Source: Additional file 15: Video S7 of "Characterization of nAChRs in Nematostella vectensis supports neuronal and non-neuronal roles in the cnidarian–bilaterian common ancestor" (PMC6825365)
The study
The authors examine nicotinic acetylcholine receptors in the sea anemone Nematostella vectensis. They add receptor agonists and blockers to living polyps, film tentacle and body-column movements, and map where the receptor genes are expressed.

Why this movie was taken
It belongs to the lidocaine tests. Lidocaine blocks voltage-gated sodium channels, which are reported in neurons but not in muscle of this species. Many whole polyps lie in one field in a depression slide, pretreated with 10 mM lidocaine for 20 min (the main text also mentions 5 mM). Nicotine, a receptor agonist, is added to 10 mM during the movie; a "10mM Nicotine +" label is printed on the last frame. There is one panel and no fluorescent marker is described. Red arrows were added by the authors to point out example animals. Magnification is 1×, with no scale bar given. The caption says 4 frames per second, but it is unclear whether this is recording or playback speed; no clock is seen in the frames supplied.

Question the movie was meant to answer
What, if anything, do the tentacles and body columns of lidocaine-pretreated polyps do before and after nicotine is added?

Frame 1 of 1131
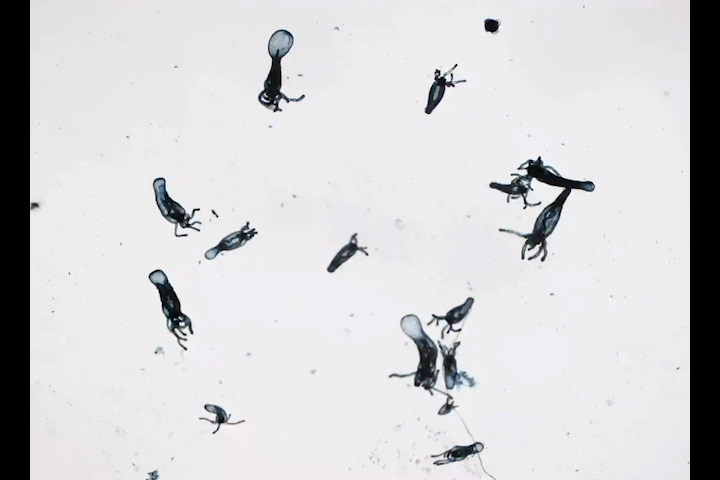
Each animal is a *Nematostella* polyp, a two-layered tube with tentacles around the mouth at one end and a rounded foot, the physa, at the other. Epitheliomuscular cells do the moving: longitudinal fibres shorten the tentacles and, through retractors in the mesenteries, the column, while circular fibres narrow it. They work against water held in the gut cavity, so relaxed, filled parts extend. A nerve net normally coordinates this.

The experiment asks whether nicotine can drive contraction when sodium-channel-dependent neuronal firing is suppressed. A response despite lidocaine would favour nicotinic receptors acting on muscle directly, or through neurons that do not need sodium spikes; its loss would suggest that spiking neurons carry the signal.

After pretreatment, with no nicotine label yet, the polyps are not fully withdrawn: most have slender tentacles protruding from the mouth end. Several hold fluid in a thin-walled physa that transmits light, swollen into a bulb in the largest animals, while the column above is narrower and opaque, probably from mesenteries and some circular constriction. Column shape varies between animals, so tone is not uniform. A single frame cannot show whether they are paralysed or merely still, or whether lidocaine caused these postures; each animal's tentacle and column length now serves as its own baseline.

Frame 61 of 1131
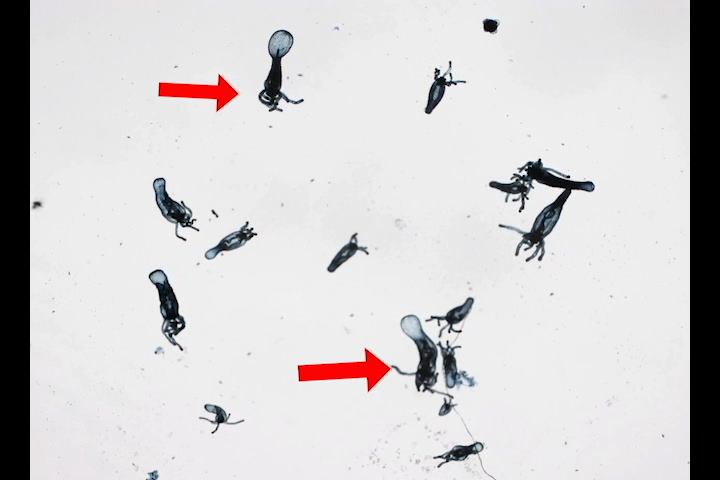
The polyps are not paralysed: their tentacles still bend while the columns hold their shape. In the dark polyp at lower left, the tentacles fold gradually into a tighter cluster below the mouth. The uppermost left-hand polyp swings a tentacle to a new angle, and the lower animal marked by the authors lifts and curves the tip of its long outstretched tentacle. These movements differ in direction and timing between animals, so bulk water flow is an unlikely sole cause. Bending without obvious shortening probably means that longitudinal muscle is contracting along one side of a tentacle.

Columns and swollen physae barely change, so there is no whole-body withdrawal. Contractility therefore survives lidocaine, perhaps through calcium-dependent muscle activity, neurons that do not need sodium spikes, or an incomplete block. With no nicotine label yet, this looks like baseline activity against which any later contraction must stand out.

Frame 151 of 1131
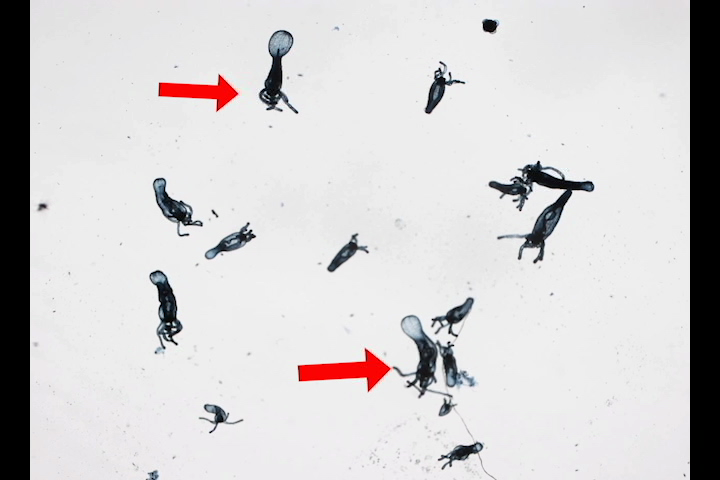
The polyps keep their columns extended while individual tentacles go on bending slowly, so the baseline activity persists under lidocaine. In the upper marked animal, one outstretched tentacle swings steadily from a sideways to a downward angle and straightens, without clear shortening. The large pale-columned polyp in the right-hand group brings its side tentacle closer to perpendicular to the column and draws others together. These gradual, unsynchronised movements fit local changes in longitudinal muscle tone better than a nerve-net-wide withdrawal.

Gut fluid is also being lost from the feet of several animals. The dark polyp at lower left folds its long tentacles beneath the mouth as its physa becomes smaller and more sharply set off from the column, the small polyp above it narrows its foot, and the upper marked animal's physa loses about 7% of its outline area. Circular muscle there is probably narrowing the wall and shifting fluid, although no travelling wave can be followed. With no nicotine label yet, I read all this as spontaneous. It is weak activity: in the authors' companion film, polyps that received only medium pass strong bulges along their columns and foot and move their tentacles far more, so lidocaine has probably reduced the baseline.

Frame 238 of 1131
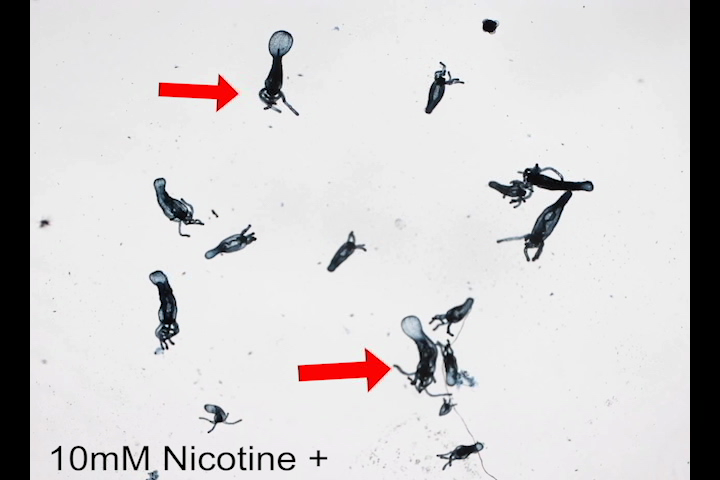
The polyps remain at their lidocaine baseline as nicotine is introduced: the label is now present, but no column has shortened and both marked animals keep fluid-filled physae. The gut cavity therefore stays inflated, with no sign yet of the mesenteric retractors being recruited.

Small tentacle movements continue and begin before the label. In the large pale-columned polyp on the right, two downward tentacles gradually curl their tips toward each other, while the side tentacle stays extended. In the lower marked animal, the long tentacle on the far side bends from an oblique line into a shallow curve without obvious shortening. One-sided longitudinal contraction probably explains both, as before.

Since these bends precede the label, I would not attribute them to nicotine. The drug may not yet have mixed through the slide or reached receptors within the tissue, so the absence of contraction here does not show that lidocaine blocks the response.

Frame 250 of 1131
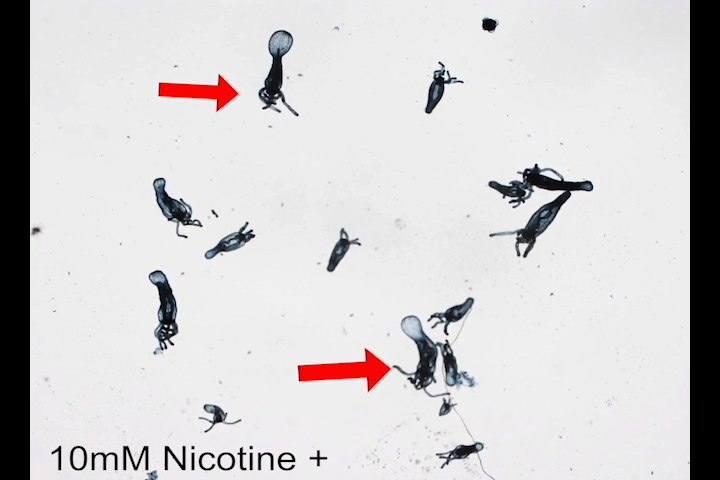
The polyps are being nudged by moving water, probably stirred as nicotine is added, and they still show no drug-driven contraction. The small central polyp and the large pale-columned one on the right swing their mouth ends the same way while their feet stay nearly in place. Each column turns as a unit with little change in length, and the pale polyp's tentacles travel with it. Loose particles at the left edge also drift sideways, and tentacles of the left-hand polyps shift slightly in the same direction. A shared direction fits flow better than independent longitudinal muscle activity, though a small active bend cannot be excluded.

Both marked animals keep their tentacles extended and physae inflated, so retractors and circular muscle show no new recruitment. The flow suggests that nicotine is only now being distributed, so this lack of response still says nothing about a lidocaine block.

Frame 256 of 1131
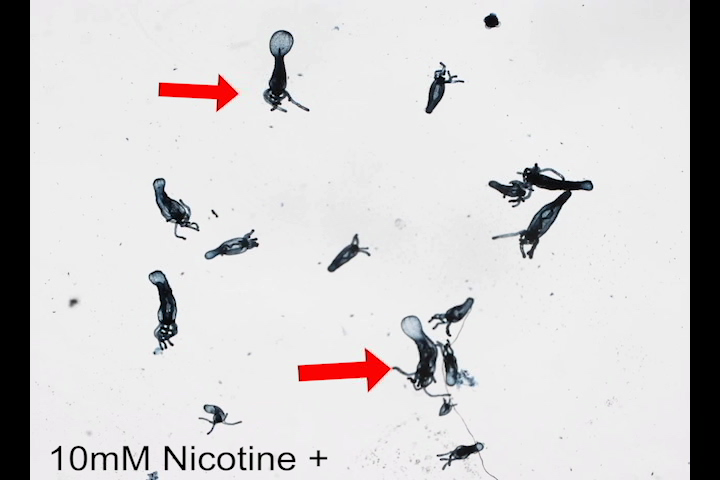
The polyps are displaced by a second, stronger pulse of water, this time in the reverse direction, and their muscles still show no recognisable response to nicotine. The small central polyp swings its mouth end back the way it came, its small left-hand neighbour and the upper marked animal move in the same sense, and their feet or physae hardly move. A loose particle near the left-hand polyps is carried much farther in the same step. Each picture is held for seven or eight frames before the next, so the movement looks instantaneous but need not have been. Such a simultaneous, reversing shift in several animals is best explained by flow rather than by coordinated nerve-net activity.

The columns pivot without clear shortening, and the upper animal's long tentacle swings outward yet remains extended. Its physa stays inflated, so no strong circular or retractor contraction has emptied it. The feet may be held by weak adhesion or friction, leaving the mouth ends free to be dragged. The lower marked animal barely changes. Stirring probably continues to spread nicotine, so a delayed response remains possible.

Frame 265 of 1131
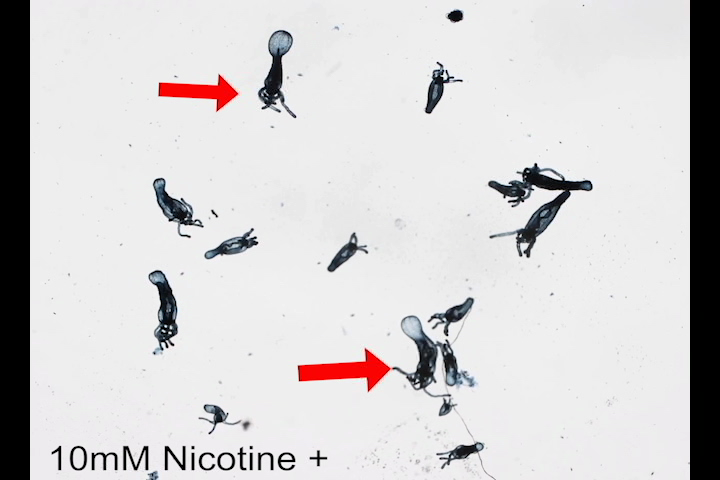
The polyps are again being shifted by moving water, and neither their retractors nor their tentacle muscles show a recognisable nicotine response yet. The upper marked animal swings its mouth end and long tentacle back toward its arrow. The central and large pale-columned polyps shift the same way, while the tentacles of the uppermost left-hand polyp move in the opposite direction. Two loose particles far apart are also carried long distances in opposite directions, so a swirling flow probably explains these differences better than muscle activity coordinated between animals.

The whole change falls between two successive pictures, each held for seven or eight frames, so its true speed cannot be read as muscle kinetics. A small active bend could be hidden in the jump.

Columns keep their length, tentacles stay extended and both marked animals retain inflated physae, so gut fluid has not been expelled by a strong contraction. Mixing is probably still under way, leaving the test of a lidocaine block open.

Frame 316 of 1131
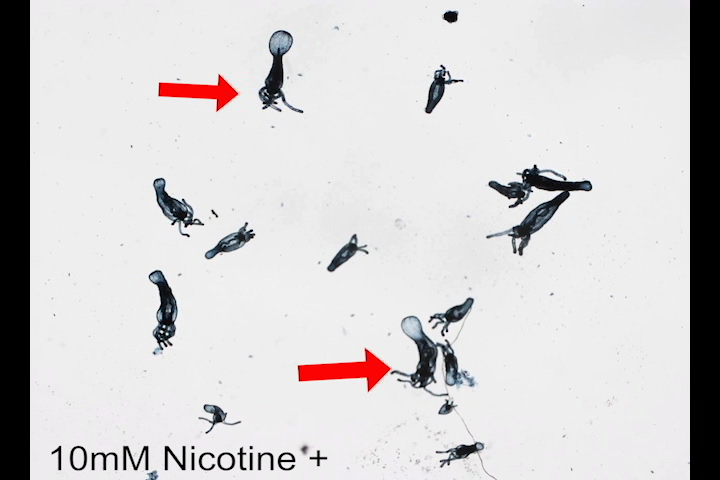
The polyps still hold their columns out and their tentacles extended, so nicotine has not yet produced a visible withdrawal. The upper marked animal's physa is, however, slowly emptying: its outline area is now about 18% below what it was at frame 61. Because the decline began before nicotine and is gradual, I read it as the same spontaneous fluid loss rather than a retractor contraction. The lower marked animal's physa is almost unchanged.

The water is quieting: a loose particle beside the small polyp at lower left travels quickly at first, then only creeps. As it slows, individual tentacles keep changing angle. The upper marked animal swings its long tentacle gradually outward. The lower one flattens the upturned tentacle beside its arrow while a second tentacle unfolds from the cluster next to it; none of these shortens clearly. The pale polyp on the right and the small polyp left of centre also turn their mouth ends. Residual flow could explain part of this, but the differing directions and slow pace also fit the local longitudinal muscle activity seen before nicotine.

Nicotine may still be penetrating the tissue, so a delayed response remains possible and a lidocaine block is not yet shown.

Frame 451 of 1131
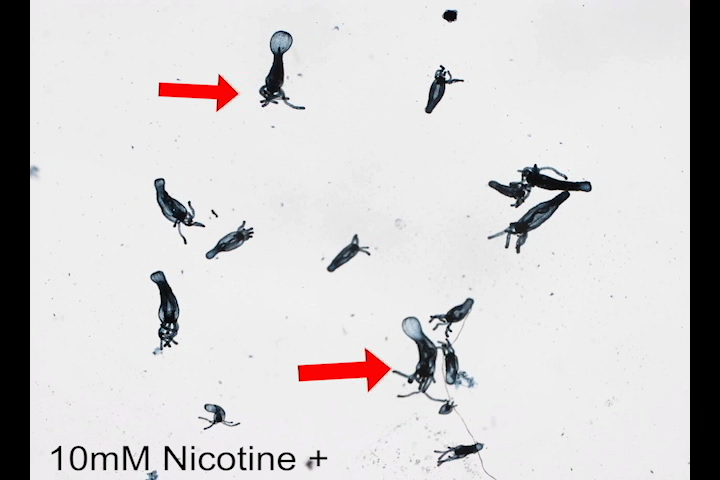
The polyps remain extended well after nicotine was added, and their tentacles are still working independently, about as actively as before the drug. In the lower marked animal, one of two tentacles lying close together near the arrow swings away from its neighbour, toward the side facing away from the physa, and stays long. The upper marked animal lifts the tip of its long tentacle, and the uppermost left-hand polyp straightens a curled one. These movements differ in direction between animals, so local longitudinal muscle tone probably contributes, though weak flow could add to them.

The upper animal's physa goes on emptying slowly, by roughly another tenth, while the dark lower-left polyp's foot has narrowed and its column lengthened slightly. None of this is a sustained drug-driven contraction. In the authors' companion film of nicotine without lidocaine, most tentacles had collapsed into short stubs, and several columns had shortened, within about 100 frames of the label, at the same playback spacing. Here about twice as many have passed, so incomplete mixing is a weaker explanation. The muscles can evidently still act, which fits lidocaine interrupting a step between nicotine and muscle. That step could be spiking neurons or the nicotinic receptor itself, and slow tissue entry remains possible.

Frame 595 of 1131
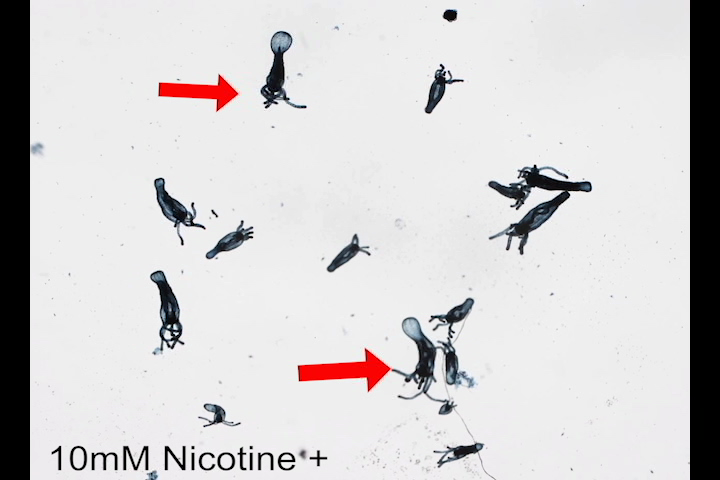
The polyps still do not withdraw in nicotine, and their movement has begun to subside: tentacles and columns now change only about a third as much as over the preceding interval. The few tentacles that do change mostly open or straighten rather than shorten. The dark polyp at lower left gradually spreads its folded tentacles from a tight bundle into an open loop below the mouth. The pale polyp on the right holds its downward tentacles slightly straighter. Longitudinal muscle there is probably easing on one side while gut fluid keeps the tentacles filled, the opposite of a sustained drug-driven contraction.

The upper marked animal's physa, already smaller, changes little over this interval, and neither marked column shortens strongly, so there is no sign of retractor recruitment. Loose particles drift only slowly, so strong flow is unlikely to be pulling the tentacles out, though it could contribute.

The longer this lasts, the less likely a brief mixing delay becomes. It fits lidocaine interrupting nicotinic signalling through spiking neurons, but direct receptor block or poor tissue entry remains possible.

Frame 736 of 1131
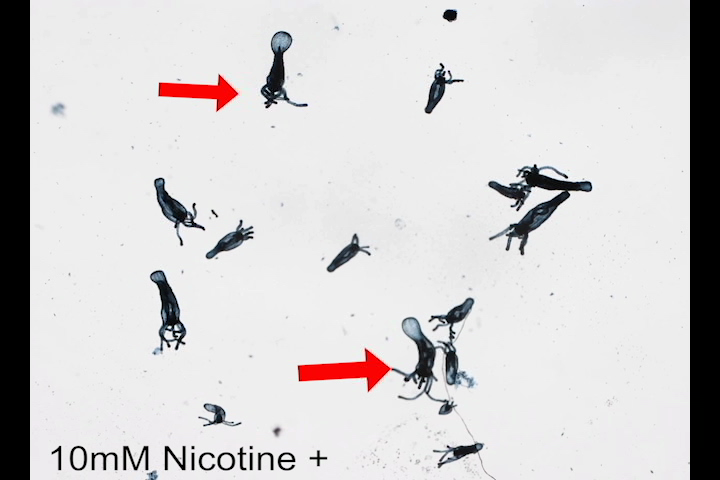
The polyps stay extended, and their tentacles keep growing quieter rather than being driven into contraction by nicotine: movement is now about a fifth of its level before the drug. The clearest change is in the dark polyp at lower left, whose crossed tentacles gradually separate until their tips hang apart below the mouth, continuing the earlier unfolding. Its longitudinal muscle is probably still relaxing locally. Suspended particles creep past while neighbouring animals hold still, so weak flow may help but is unlikely to be the whole cause.

Both marked animals keep their long tentacles and show no clear column shortening, which argues against even a slow build-up of retractor tone. The upper one's physa has shrunk to about two thirds of its area at frame 61, so gut fluid is still being lost or moved, too slowly for a withdrawal reflex. Deepening lidocaine action, receptor desensitisation or simple rest could each explain the fading of bends. The quiet weakens the case that the muscles remain fully able to respond: an interrupted spiking neuronal step still fits, but so does a more general loss of excitability.

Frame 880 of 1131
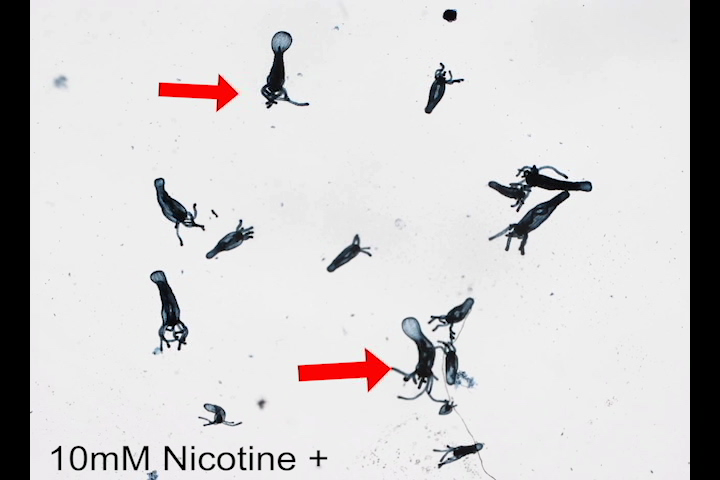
The polyps have become almost still, with tentacles and columns holding the extended postures they had already reached, so prolonged nicotine has not produced even a delayed withdrawal. Movement is about a tenth of its level before the drug. Both marked animals keep their long tentacles, and the upper one's physa, though still rounded, continues its slow shrinkage. The dark polyp at lower left opens its tentacle loop only slightly further. The upper marked animal's mouth end and tentacle bases shift very slightly without shortening. A loose particle keeps drifting slowly while the small polyp beside it holds its pose, so residual flow is too weak to move the animals much but could explain such small shifts.

Holding fluid-filled shapes probably needs little new muscle activity. The missing contraction still fits a lidocaine block of spiking neurons between nicotinic receptors and muscle. But because spontaneous bending has also nearly stopped, this interval cannot separate that from receptor block or desensitisation, or from generally depressed muscle; a stimulus that acts directly on muscle would be needed.

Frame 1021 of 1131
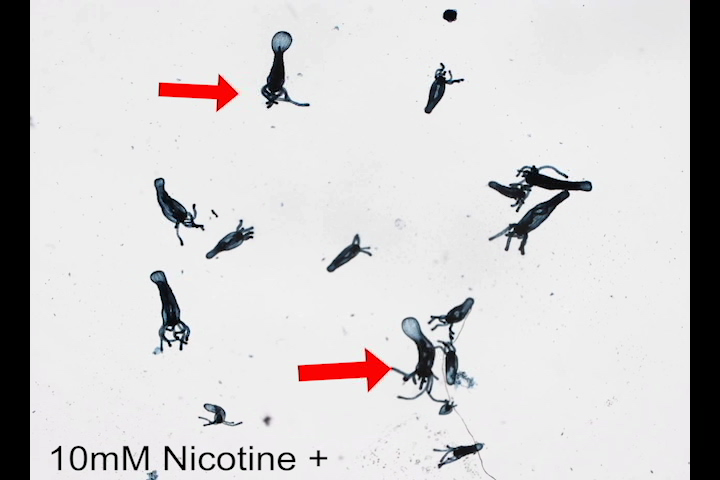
The polyps did not visibly respond over this interval: columns and tentacles hold the postures they already had. In both marked animals the long tentacles stay out, so neither the tentacle's longitudinal muscle nor the mesenteric retractors have been recruited. The upper animal's physa goes on losing a few per cent of its area, the only slow change left. At most, the tentacle tips of the dark polyp at lower left shift slightly, too little to call active bending. Loose particles still drift past motionless neighbours, so the recording is live and the stillness belongs to the animals.

The absence of withdrawal is now sustained across the group, making late drug arrival an even weaker explanation. It is consistent with lidocaine silencing sodium-channel-dependent neurons needed to relay nicotine's effect to muscle. The near loss of spontaneous bending, however, leaves receptor block or desensitisation and generally depressed muscle equally open, as before.

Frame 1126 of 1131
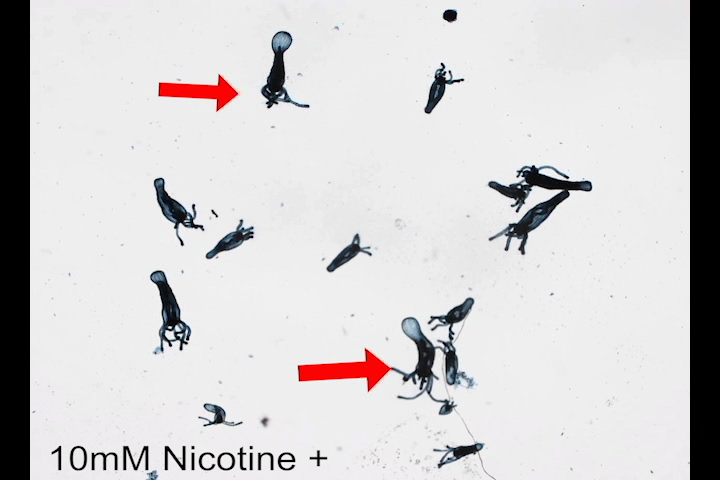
The polyps end the recording without withdrawing: no column or tentacle changes visibly over this interval, while a loose particle beside the small lower-left polyp still wanders back and forth, so the recording is live. Both marked animals keep their long tentacles, so neither the longitudinal muscle nor the mesenteric retractors have built up visible tension. The upper one's physa ends with little more than 60% of its starting outline area, a loss that began before nicotine.

Across the movie, lidocaine-treated polyps bent their tentacles before nicotine, were pushed about by flow during its addition, bent them as much again afterwards, then gradually fell still while extended. Muscle could therefore still contract when nicotine arrived, yet no sustained contraction followed, whereas in the companion film nicotine alone collapsed most tentacles. That fits nicotinic receptors normally acting through sodium-channel-dependent neurons, with lidocaine cutting the relay to muscle. It is not proof: lidocaine blocks *Torpedo* muscle-type nicotinic receptors directly, half-maximally near 73 µM, and speeds their desensitisation [PMC4753328], and 10 mM is over a hundred times that. A direct muscle stimulus after nicotine would test whether the late stillness is depressed muscle.

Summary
A *Nematostella* polyp moves by pulling muscle fibres in its epithelia against fluid in its gut. Longitudinal muscle bends or shortens tentacles and column, circular muscle narrows the wall, and a nerve net normally coordinates both. No clock is shown, so times are frame numbers; each picture is held for seven or eight frames, which makes quick movements look like jumps.

Before nicotine (frames 1–151), lidocaine-treated polyps bent individual tentacles without synchrony while their columns stayed extended, and some physae began to shrink. The nicotine label was present by frame 238. Moving water swung several animals one way and then back around frames 241–265, and I do not count those jumps as muscle responses. From frames 316 to 451 tentacles bent about as much as before nicotine. Movement then fell to about a third by frame 595, a fifth by 736 and a twentieth at the end, while a dark lower-left polyp unfolded its tentacles. No withdrawal occurred by frame 1126.

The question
Before nicotine, pretreated polyps moved their tentacles locally and held or slightly increased column length (frames 1, 61, 151). After it, tentacles stayed long and, if anything, became more spread out, and no column shortened strongly (frames 316, 736, 1126). In the authors' companion film, nicotine without lidocaine collapsed most tentacles into stubs, and shortened several columns, within about 100 frames of its label at the same playback spacing. Here almost 900 frames passed without that.

The movie answers what these animals did fairly clearly, but only partly answers why. The result fits lidocaine interrupting sodium-channel-dependent neurons between nicotinic receptors and muscle. Direct receptor block is a serious alternative: lidocaine half-blocks *Torpedo* muscle-type nicotinic receptors near 73 µM and speeds their desensitisation [PMC4753328], far below the 10 mM used here. Poor drug entry and depressed muscle are not excluded either. The companion animals are different polyps, many with longer tentacles to begin with, and flow could hide small movements around frames 241–265.

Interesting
1. The upper marked polyp's physa loses more than a third of its outline area between frames 61 and 1126. The decline is already under way by frame 151, and the lower-left polyp's physa shrinks early too, so nicotine did not start it. Slow circular contraction or fluid leaving through the mouth could explain it. I am sure of the shrinkage, not of the cause. Dye in the gut and measured wall diameters, with and without nicotine, would test it.

2. Tentacles bend one at a time despite lidocaine (frames 1–151), but much less than in the companion film of polyps given only medium, where columns also pass strong bulges. Calcium-dependent muscle activity or non-spiking neurons could drive what remains, though incomplete block is possible. I am confident of the bending, less so of its source. Muscle calcium imaging with calcium-channel blockers or a more selective sodium-channel blocker would help.

3. Bending fades only after frame 451, well after nicotine arrived, and tentacles then open rather than shorten. Movement did not fade in the shorter medium-only film, so adding liquid alone is an unlikely cause. It could mean deepening lidocaine action, desensitisation or depressed muscle. I am sure of the fading, not of its cause. Time-matched polyps in lidocaine alone, followed by washout or potassium-induced contraction, would separate these.

